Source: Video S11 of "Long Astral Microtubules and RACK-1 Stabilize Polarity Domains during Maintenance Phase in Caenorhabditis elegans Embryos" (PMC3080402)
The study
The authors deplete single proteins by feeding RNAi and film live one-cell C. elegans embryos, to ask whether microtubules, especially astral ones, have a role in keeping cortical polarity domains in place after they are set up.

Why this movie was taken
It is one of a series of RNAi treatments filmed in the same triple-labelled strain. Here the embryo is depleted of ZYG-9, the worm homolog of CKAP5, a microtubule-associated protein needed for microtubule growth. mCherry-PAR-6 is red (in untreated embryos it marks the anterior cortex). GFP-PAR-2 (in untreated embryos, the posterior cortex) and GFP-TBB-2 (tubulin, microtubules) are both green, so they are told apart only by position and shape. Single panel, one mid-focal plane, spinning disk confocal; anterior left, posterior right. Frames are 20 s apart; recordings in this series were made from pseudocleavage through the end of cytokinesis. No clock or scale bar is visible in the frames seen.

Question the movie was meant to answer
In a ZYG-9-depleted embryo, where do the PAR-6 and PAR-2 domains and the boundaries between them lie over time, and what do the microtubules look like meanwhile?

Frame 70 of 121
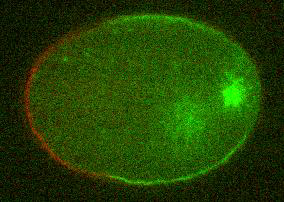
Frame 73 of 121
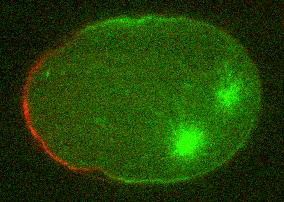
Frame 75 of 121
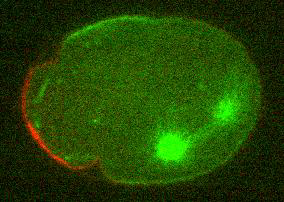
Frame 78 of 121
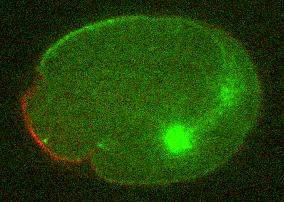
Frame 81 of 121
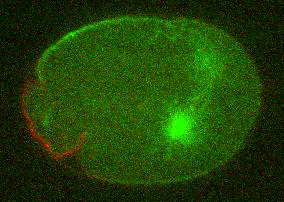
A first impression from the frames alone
Spindle turning, one-sided boundary advance and whole-embryo rotation share one rotational sense and may be one process. Seen: from about frame 70 the originally anterior pole swings to one flank and the posterior pole toward the other. The PAR-2 front and a PAR-2 notch move anteriorly almost only on the latter flank. From about frame 90 the lobe, spindle and cortex turn in the same sense. The spindle angle briefly eases at frame 75 but the net turn keeps its sense. The notes treat spindle swinging and whole-cell rotation as separate. Inference: a circulating cortical component could begin in anaphase, so each boundary's movement would be anterior convergence plus rotation. That would explain the large advance on one flank and near standstill on the other without unequal PAR stability.

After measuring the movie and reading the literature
Worm embryo turns as one only late
In the one ZYG-9-depleted worm zygote filmed, the spindle and the polarity domains first move separately, at times in opposite directions, and only afterwards turn together through about 80 degrees.

First, the limits: one zyg-9 embryo, one plane, 20 s steps, no myosin signal. The tests that a mechanism needs (replicates, cortical myosin, 3D, handedness) cannot be run, and the one quantitative test of a ring-driven turn came out against it.

The first reader proposed that spindle turning, one-sided boundary advance and late whole-embryo rotation may be one process starting in anaphase. I unwrapped the cortex along the eggshell and tracked PAR-6 edges, the PAR-2 kink, the posterior PAR-2 patch and both spindle poles. The net senses agree, all counter-clockwise as displayed. The time courses do not.

From frame 66 to 79 both PAR-6 edges move anteriorly, 53 units on the upper flank and 27 on the lower (1/360 perimeter). The advance is unequal, but neither flank stands still, and the rotational part is 13 units. At 73-76 the spindle swings back 18 degrees and the cortex does not follow. This phase resembles the strong anterior cortical flow and extra anterior furrow already described for ZYG-9 loss.

From 79 to 87 the spindle turns a further 43 degrees while the PAR-6 lobe turns about 28 units the other way, both edges together; this is visible by eye. The PAR-2 kink runs against the lobe and meets it near frame 88. Cytoplasm texture, a coarse measure, shows no lasting circulation in the spindle's sense before about 89. Increments of spindle and lobe correlate at -0.30 before frame 88 and at +0.80 after.

From 90 to 98 spindle, lobe, posterior PAR-2 patch and cytoplasm turn together by about 80. Spindle speed is highest at intermediate angles, as in the whole-cell rotation published for the AB cell. But speed divided by sin 2phi falls five-fold, and fast turning precedes the visible later furrow, starting instead as the anterior lobe closes. Which force turns the cell is therefore open.

Among 5 other movies, none shows such a locked turn. dnc-2 is a partial match: spindle and PAR-6 centroid shift in the same sense, but mainly one edge moves, and they uncouple later. In rack-1 the spindle turns 80 degrees with no domain movement. Control and zen-4 show none; tbb-2 is unusable.

The source paper reports two furrows and boundary tilt at NEBD; its figure stops at furrow initiation. The late turn is a single new case of a known kind. The one-process reading is not supported.

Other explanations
R1. One circulating cortical component from anaphase (first reader): about 10%. For: net sense agrees; +13 rotation term in 66-79. Against: spindle -18 with centroid +5 (73-76); spindle +43 with centroid -28.5 (79-87); correlation -0.30 before frame 88; flanks in opposite senses at 71-80.
R2. Release by closure of the anterior lobe: the two lobe membranes meet at about frame 92, just as fast turning starts. Timing fits at least as well as the later furrow; about 25% for step 3; cannot be separated here.
R3. Chiral rotational flow around the AP axis (PMC4269833, PMC6803361) seen obliquely: about 10% for the late turn. Against: outline contents turn within the image plane. 3D is needed.
R4. Tilt or focus change: may explain part of the 18 degree reversal and pole brightness changes at 73-80; under 5% for the late turn.
R5. Unequal PAR stability or clearing for 66-79: not excluded. PAR-2 fades on the lower and posterior flank from about frame 70 while the upper segment brightens.

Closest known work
Nearest: PMC11194556 (opened). Ring tension turns the whole AB cell, spindle and ring together, inside the eggshell until the spindle lies on the long axis; also argued for mouse zygotes. Same: late co-rotation towards the long axis. Differs: different cell and plane; 'zyg-9' was not found in that text. What is left as new: one zyg-9 zygote in which spindle and PAR domains co-rotate late after a phase of opposite turning.
PMC9799973 (opened): ZYG-9 loss gives a posterior transverse spindle, enhanced anterior myosin flow, an ectopic anterior furrow and a midzone furrow. Same: phase 1. Differs: no rotation found in the passages read.
PMC6803361 (passages opened): rotational cortical flow in compressed zygotes, around the AP axis.
PMC4269833, PMC7394549: abstracts only. Schonegg 2014, Singh and Pohl 2014, Werner 2007: seen only as cited, not opened, so they could contain a closer case.

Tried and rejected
Came out against my own reading: rate / sin 2phi falls five-fold in the main movie (hand arithmetic on) and is irregular in S12 (about 19, 10, 10, 16, 23, 31, 6 per two frames from 50 to 64); most of the S12 turn precedes its visible furrow at about frame 64-66. I therefore dropped the claim that S12 repeats a whole-cell turn and that the initial tilt sets the sense (two embryos, two treatments). Also dropped: 'coincides with ingression of the later furrow'.
The mean/half-difference split does not give one continuing rotation: +13, then -25, then +76 with a +6 step at 87-90. Automatic notch tracking swaps notches after frame 92; the steepest-gradient PAR-2 front is erratic at 76-79 and 81; PAR-6 tracking before frame 54 is unreliable. Cytoplasm correlation before frame 80 is weak.
Not runnable: more zyg-9 embryos, cortical myosin, 3D, handedness (slide orientation unknown).

